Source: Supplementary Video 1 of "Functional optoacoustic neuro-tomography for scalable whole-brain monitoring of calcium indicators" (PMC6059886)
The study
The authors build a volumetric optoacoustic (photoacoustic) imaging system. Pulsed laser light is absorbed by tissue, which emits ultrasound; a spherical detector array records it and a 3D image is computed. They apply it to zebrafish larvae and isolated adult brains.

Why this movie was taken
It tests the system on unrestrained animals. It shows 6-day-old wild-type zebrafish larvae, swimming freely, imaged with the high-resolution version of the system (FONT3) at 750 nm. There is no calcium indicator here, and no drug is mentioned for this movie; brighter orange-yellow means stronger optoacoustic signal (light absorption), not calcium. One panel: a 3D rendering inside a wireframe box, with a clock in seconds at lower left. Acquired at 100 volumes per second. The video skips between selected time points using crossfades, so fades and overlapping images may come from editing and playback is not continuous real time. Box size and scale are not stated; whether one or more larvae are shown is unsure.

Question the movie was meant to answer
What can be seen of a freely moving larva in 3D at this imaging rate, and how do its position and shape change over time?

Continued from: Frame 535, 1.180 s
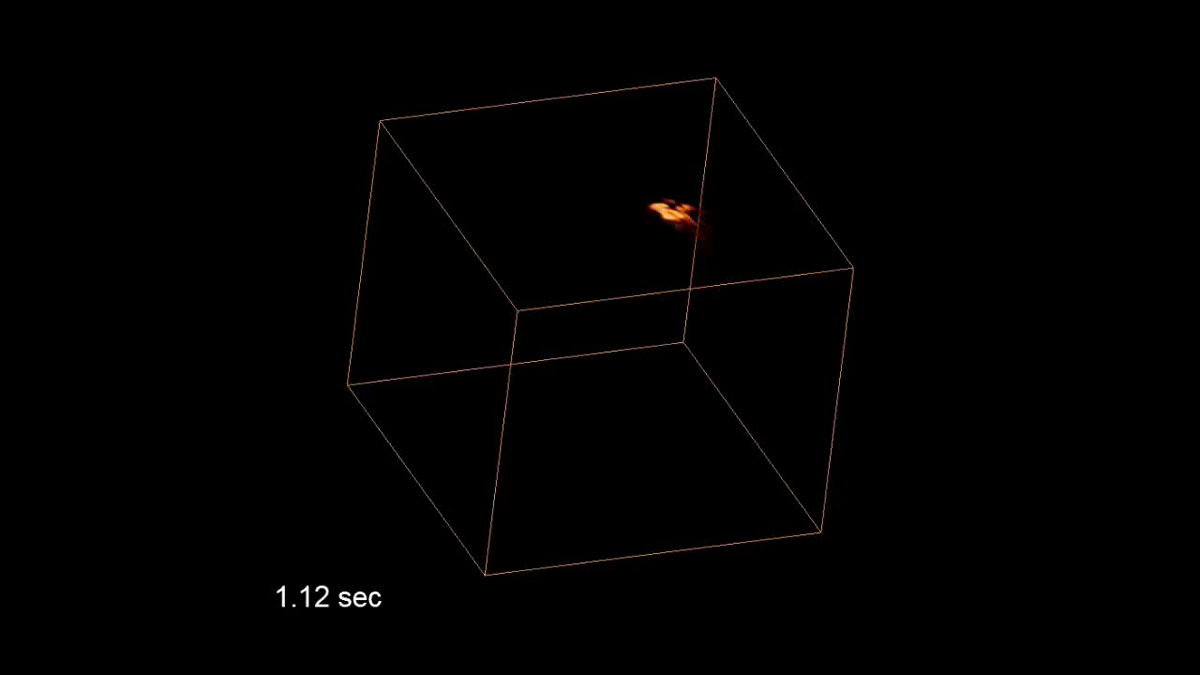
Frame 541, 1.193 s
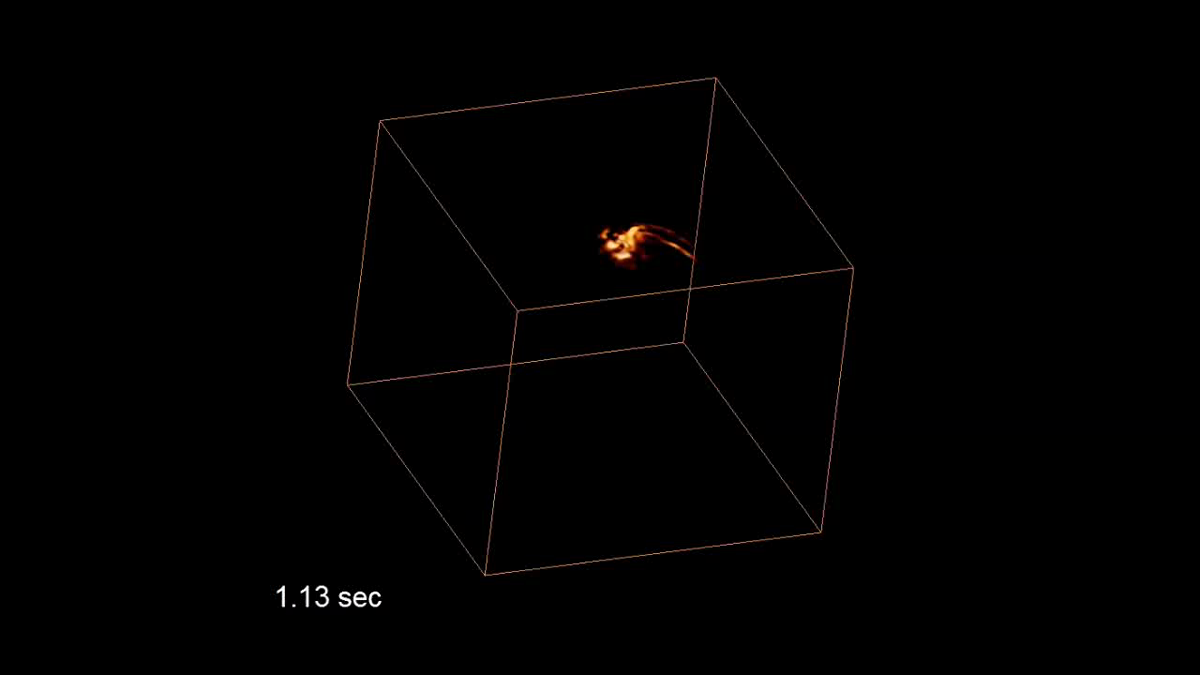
The larva is still in its burst: its head end advances by roughly half a visible body length in one 10 ms volume, while the trunk takes up a smooth one-sided curve. The compact body at 1.12 s becomes a broad cluster of head pigment with a long, arched trunk behind it. The rear end lies near the faint trailing signal seen before, so some of the apparent advance is probably the body unbending or turning out of a foreshortened view, not travel. Contraction on the inside of the curve probably forms the arch, as one phase of the tail beat, but a single pose cannot show which way the bend is moving.

Two thin strands curve in parallel behind the head, again fitting melanophore stripes of one body. The head signal separates into several patches, probably the eyes and head or yolk melanophores. Their return within 10 ms supports the view that the earlier loss reflected detection or orientation, not pigment.

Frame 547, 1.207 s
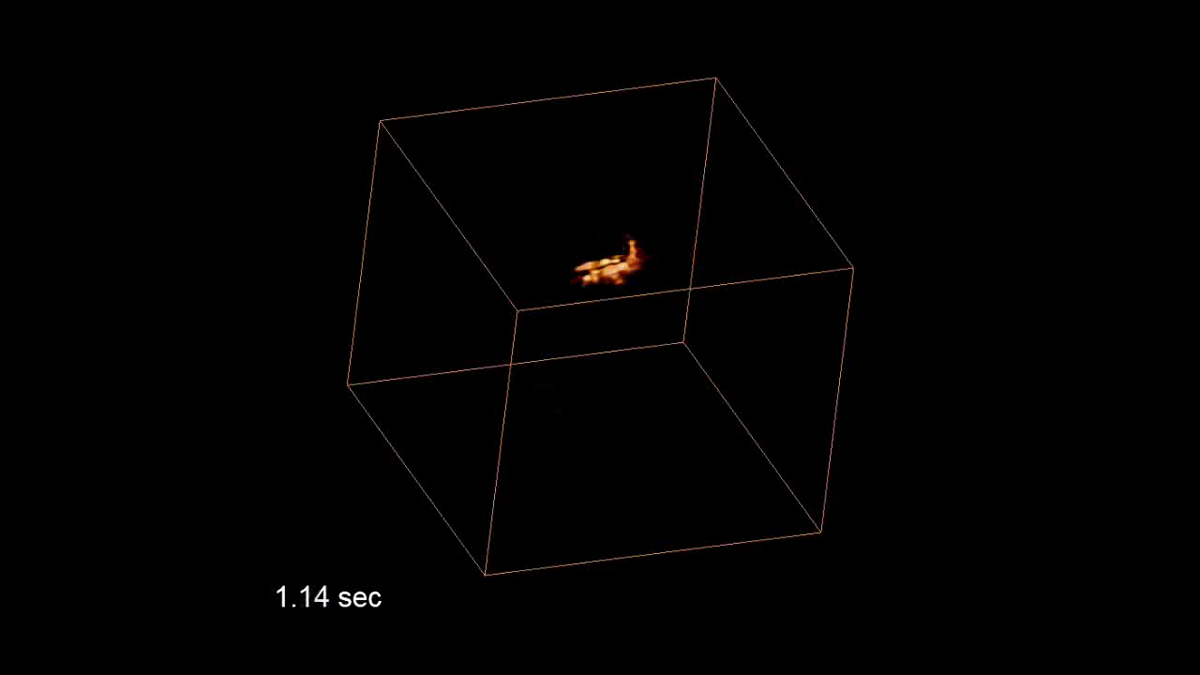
The larva probably reverses its tail beat while still moving forward. At 1.13 s the trunk arches to one side behind the head; by 1.14 s a short segment at the rear rises sharply to the opposite side. Muscle on the formerly outer side probably shortens as the other side relaxes. If this is a half-beat of about 10 ms, it would mean roughly 50 Hz. In other work, fast larval swimming reaches such rates, but two poses cannot establish a frequency, and a roll could mimic the reversal.

The head region also shifts by roughly a third of the visible body length, continuing the burst. Its scattered patches become nearly parallel, lengthwise bands, probably head, yolk or trunk melanophores seen at a new angle. The long, thin trunk stripes are no longer visible, so the rear body is probably foreshortened or poorly detected, and the upturned piece may be only part of the tail.

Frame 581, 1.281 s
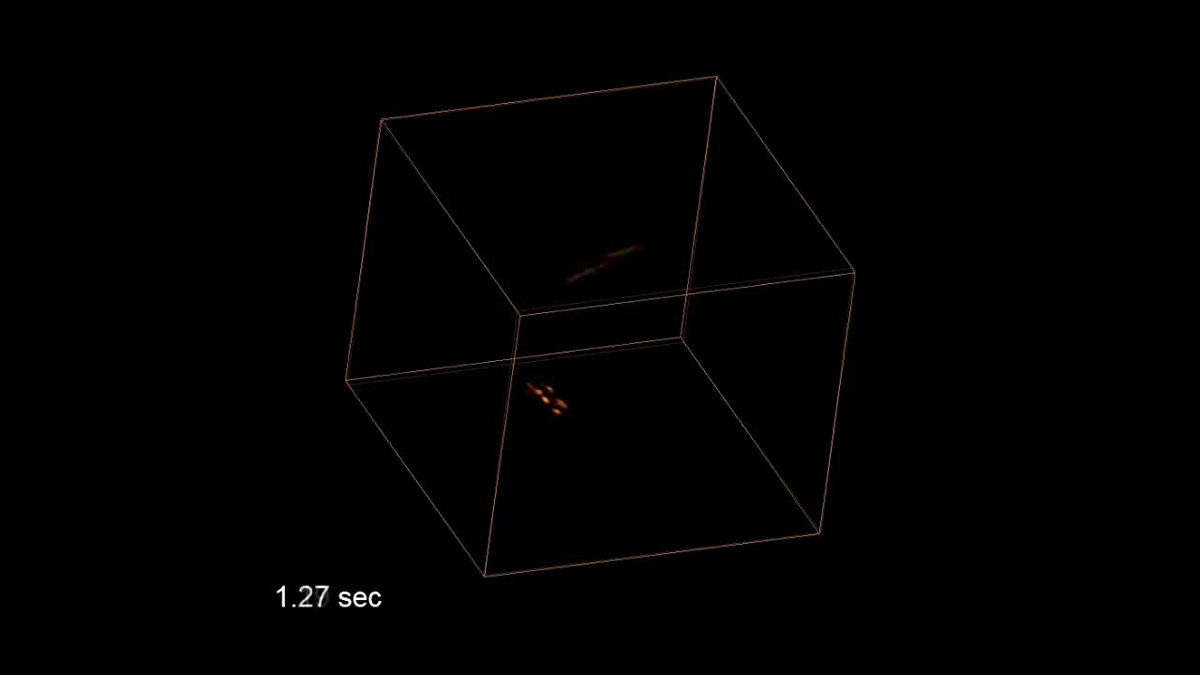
The larva throws its trunk into an S and then keeps turning as this clip fades. At 1.15 s the body arches one way behind the broad, patchy presumed head and the opposite way toward the upturned tail. This probably means left and right muscle are shortening at different trunk levels, as in a swimming wave, though a single pose cannot show its direction. Two pigment lines follow both bends and converge toward the tail, fitting melanophore stripes. The recovery of full length within 10 ms supports foreshortening at 1.14 s.

By 1.16 s the body has swung onto a much steeper axis, displaced toward the presumed head, so the burst is not yet over. It is short and compact at 1.17 s, extended again at 1.18 s and nearly straight by 1.19 s, and over these last volumes it lies progressively back from the point the presumed head reached. A bend and return onto a new heading would explain this, but the ends can no longer be identified in the fading image, so a turn and a simple recoil look alike. Only the last pose suggests that bending is weakening.

The separate body with paired rows of spots arrives by crossfade, so its different place is not evidence of swimming. It stays put while its spots rearrange slightly, perhaps a small roll.

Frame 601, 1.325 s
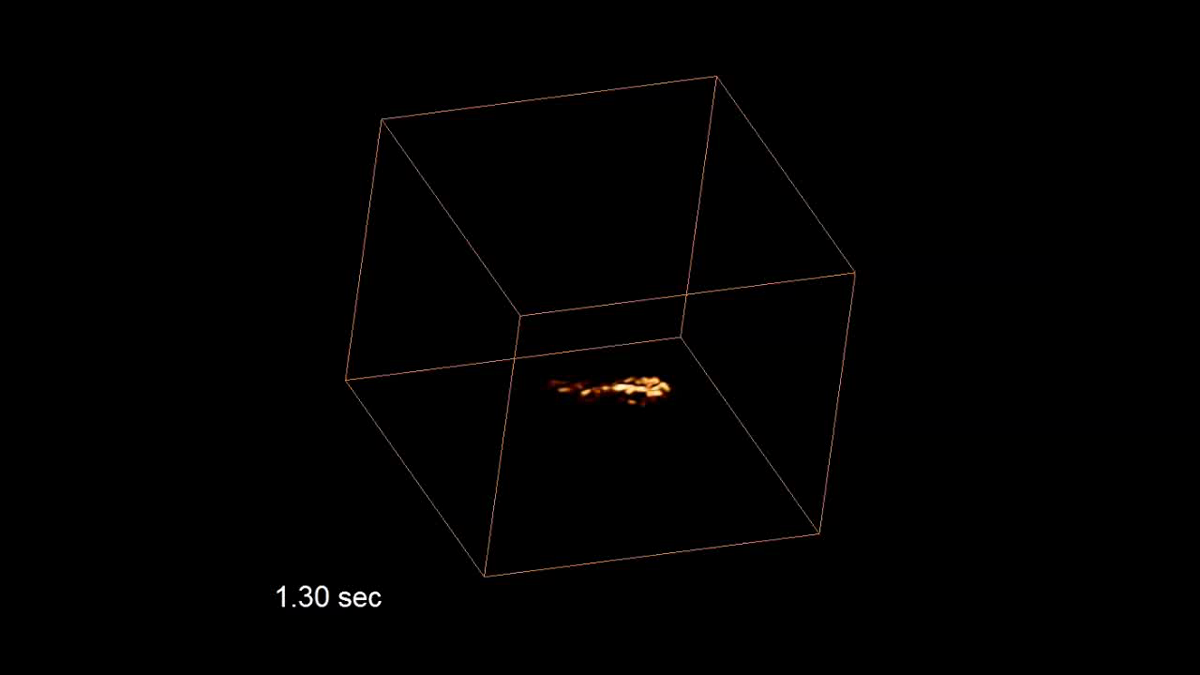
The larva breaks from near stillness into a fast turn and forward launch, all within about 30 ms. At 1.27 s it holds its pose. By 1.28 s its compact body lies on a clearly different axis, with two round, intense absorbers at one end, the best candidates so far for the melanin-rich eyes. One-sided trunk contraction probably swings the head round, though pitch or roll could add to the change.

By 1.29 s the head has moved forward and two thin melanophore stripes curve together into the tail; by 1.30 s the trunk is nearly straight. Contraction of the opposite side probably unbends the trunk and drives the tail against the water. The head advances about a third of the final visible length per volume, but the rear tip barely moves, so much of this is unfolding rather than travel.

The sequence resembles an escape start, but no stimulus is known. The brightening continues after the crossfade, so orientation or position probably improves detection.

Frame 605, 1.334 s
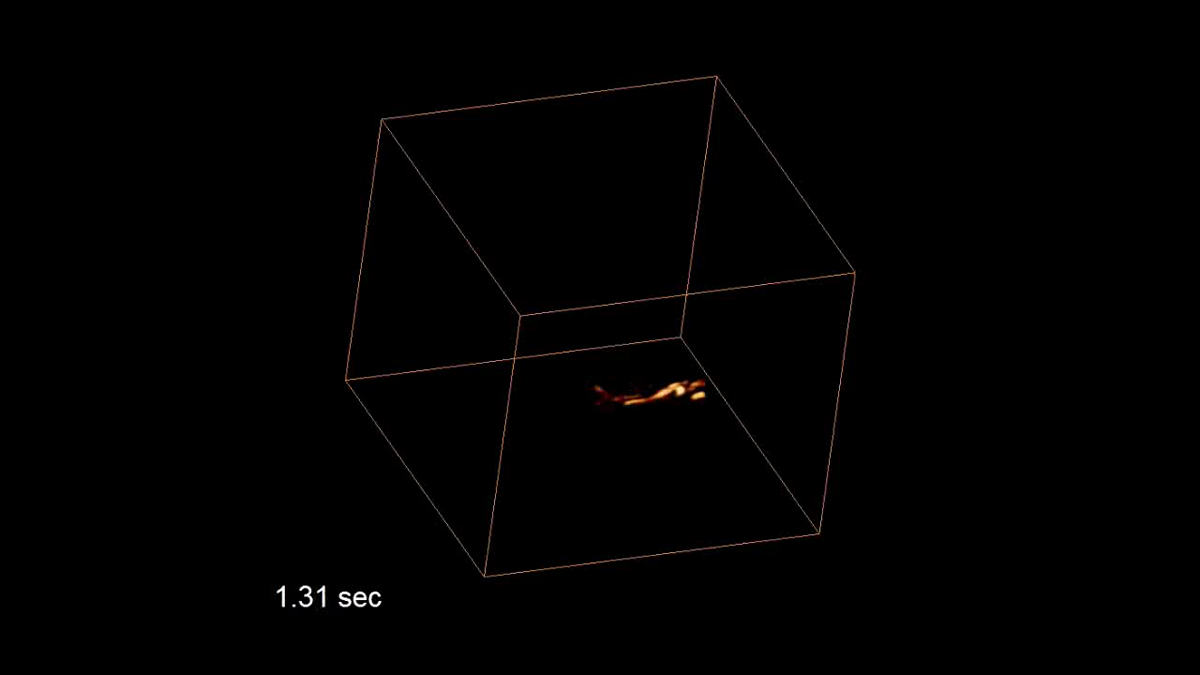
The larva is now travelling forward as a whole, no longer just unfolding: within one 10 ms volume its rear end and its leading end both advance by roughly a third of the visible body length. The nearly straight trunk also takes up a shallow S, curving one way toward the tail and the other way behind the head. Opposite sides are therefore probably shortening at different trunk levels, as in a swimming wave pushing against the water, though pitch or roll could mimic part of this. If the visible length is most of the body, the pace would be around 30 body lengths per second, within the range reported for escapes and fast bursts in other work, but one step with no scale is weak evidence.

The front of the larva ends in an abrupt straight cut, so its head is probably leaving the reconstructed volume. The lost head patches therefore say nothing about pigment. A thin, continuous line along the mid-trunk again fits a melanophore stripe.

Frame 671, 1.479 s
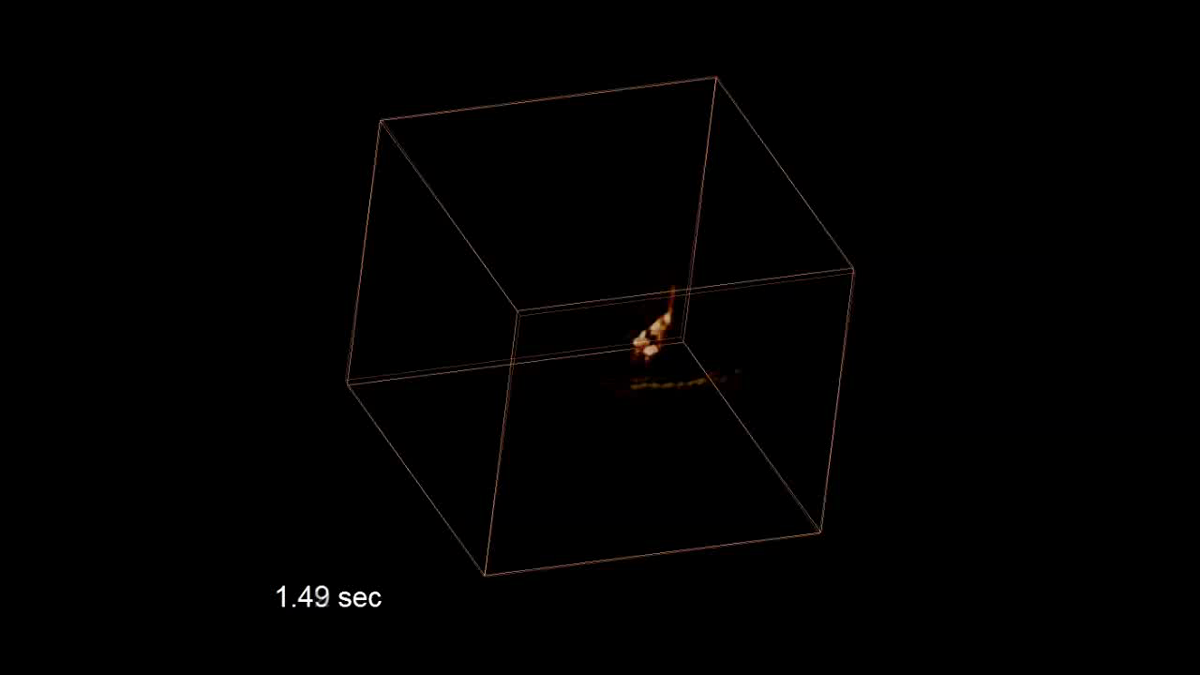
The larva stops travelling but keeps moving its tail, so the burst is probably winding down. By 1.33 s the S has straightened and the front reaches farther forward; from then until about 1.38 s both ends stay nearly level. The rear trunk arches to one side at 1.36 s and lies toward the other by 1.38 s, while the front barely shifts. Weaker alternating contraction of caudal muscle, with drag cancelling thrust, would explain this, though steering or braking is also possible. The rapid pace I estimated was not sustained. Signal now extends past the earlier straight cut, which weakens my claim that the head had left the volume; the faint paired spots there may be eyes.

The incoming larva is a separate clip. Two bright absorbers at one end of its compact body are probably eyes, and a thin tail trails opposite. By 1.49 s (overlapped clock) its front tilts relative to the tail, probably the start of a one-sided bend, though roll could contribute.

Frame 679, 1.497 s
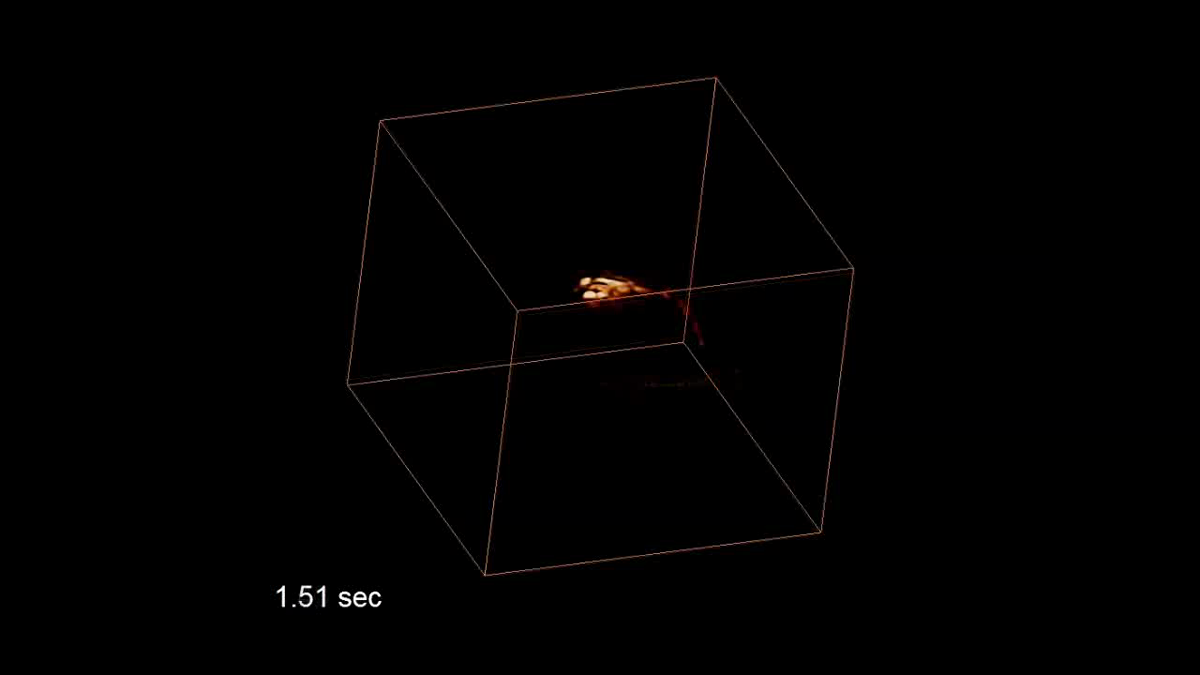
The larva carries through the bend that began at 1.49 s, then reverses it and stretches out. By 1.50 s its head has swung through roughly a right angle or more in this view, toward the side where the tail already lay. By 1.51 s the trunk curves the opposite way, with the head partly swung back. Muscle on the first concave side probably shortens, then relaxes as the opposite side contracts.

The head shifts by about half the final visible length in the last 10 ms, but the tail tip barely moves, so this is mostly unfolding, not yet clear forward travel. A bend and counterbend this fast resemble an escape start, although a vigorous turn is possible and pitch or roll could exaggerate the angles.

At 1.50 s the two bright absorbers, probably eyes, lead separate strands that converge on the tail, suggesting paired melanophore rows on one body. More strands appear by 1.51 s, probably newly exposed by rotation. The faint beaded line is the fading previous clip.

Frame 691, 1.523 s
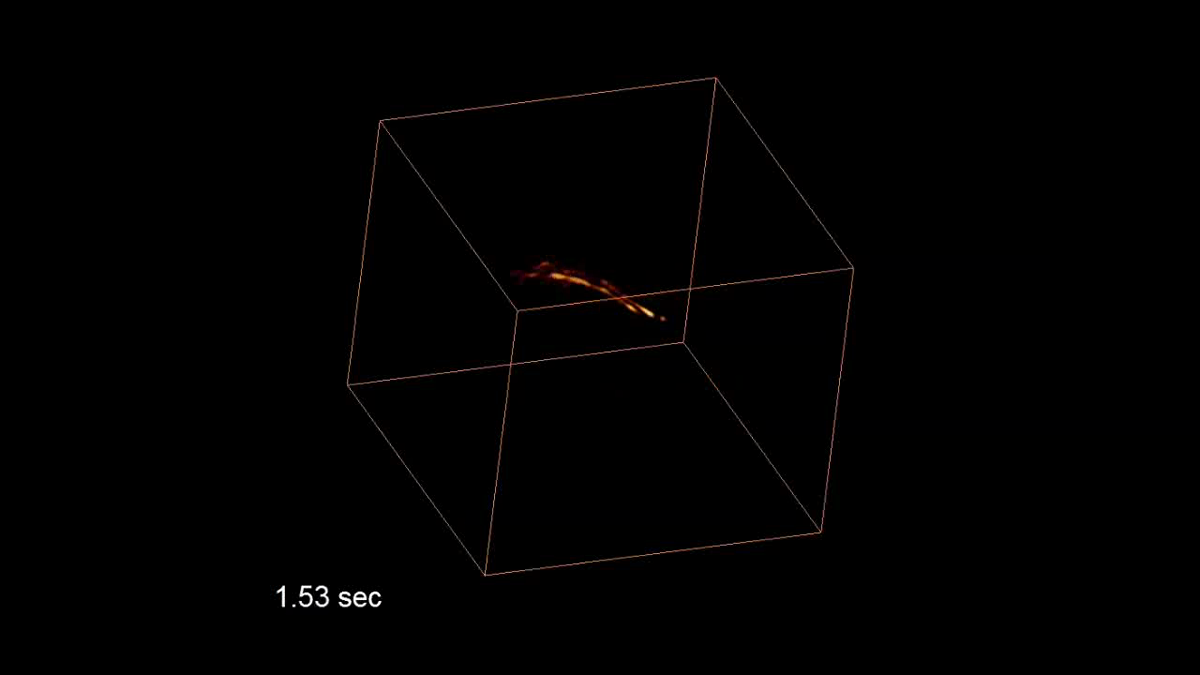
The larva is now swimming forward, its trunk bend switching sides in each 10 ms volume. At 1.51 s the trunk arches one way into the tail, by 1.52 s it bends the opposite way, and by 1.53 s it has returned to a shallower arch on the first side. Left and right muscle are probably shortening in turn. Half-beats of about 10 ms would mean roughly 50 Hz, as I guessed for the earlier burst, but one sample per half-beat could miss faster beats.

The head end leads by nearly half the final visible length over 20 ms, more in the first step, and the rear end also shifts forward overall, so this is travel as well as unfolding, although the faint tail tip may be missed.

The head, with the presumed eyes, dims as trunk and tail brighten. Melanin cannot redistribute that fast; the body is probably sliding through a zone of stronger light or detector sensitivity. Two strands still run together toward the tail, fitting melanophore stripes.

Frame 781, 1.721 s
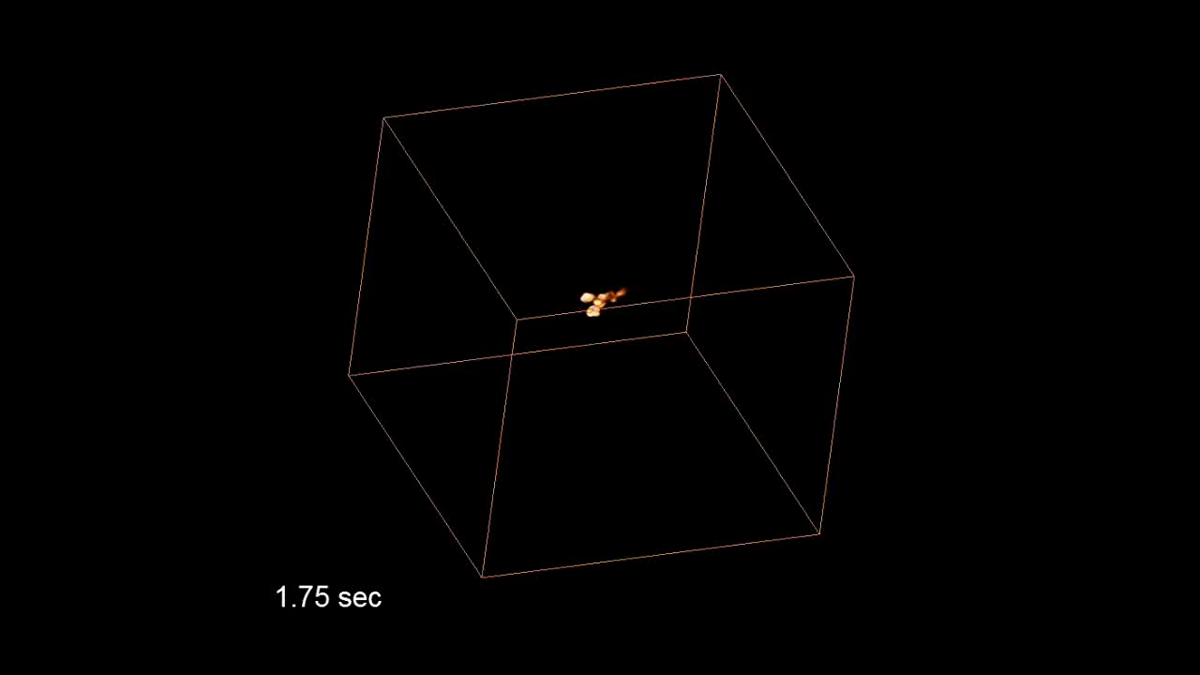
The larva's burst is probably dying down. At 1.53 s its trunk is strongly arched, by 1.55 s it curves shallowly the other way, and by 1.58 s it is nearly straight; no strong bend reappears in any of the 10 ms volumes up to 1.63 s. Weaker trunk contraction, with drag cancelling the remaining thrust, would explain this. The visible front gains little ground, but the head is now too faint to prove a stop. The stripe shrinks to a short piece at 1.60 s, then lengthens again by 1.63 s, before the larva fades out. Changing orientation or position in the sensitive zone fits this better than pigment change.

The incoming larva is a separate clip. Two intense, round absorbers side by side, very probably the melanin-rich eyes, lead a short chain of probable head and trunk melanophores. The eyes advance by roughly three-quarters of the short visible length during the crossfade and just after, suggesting forward swimming or a glide. The tail beat driving it cannot be seen, probably because the tail is foreshortened or too weakly pigmented.

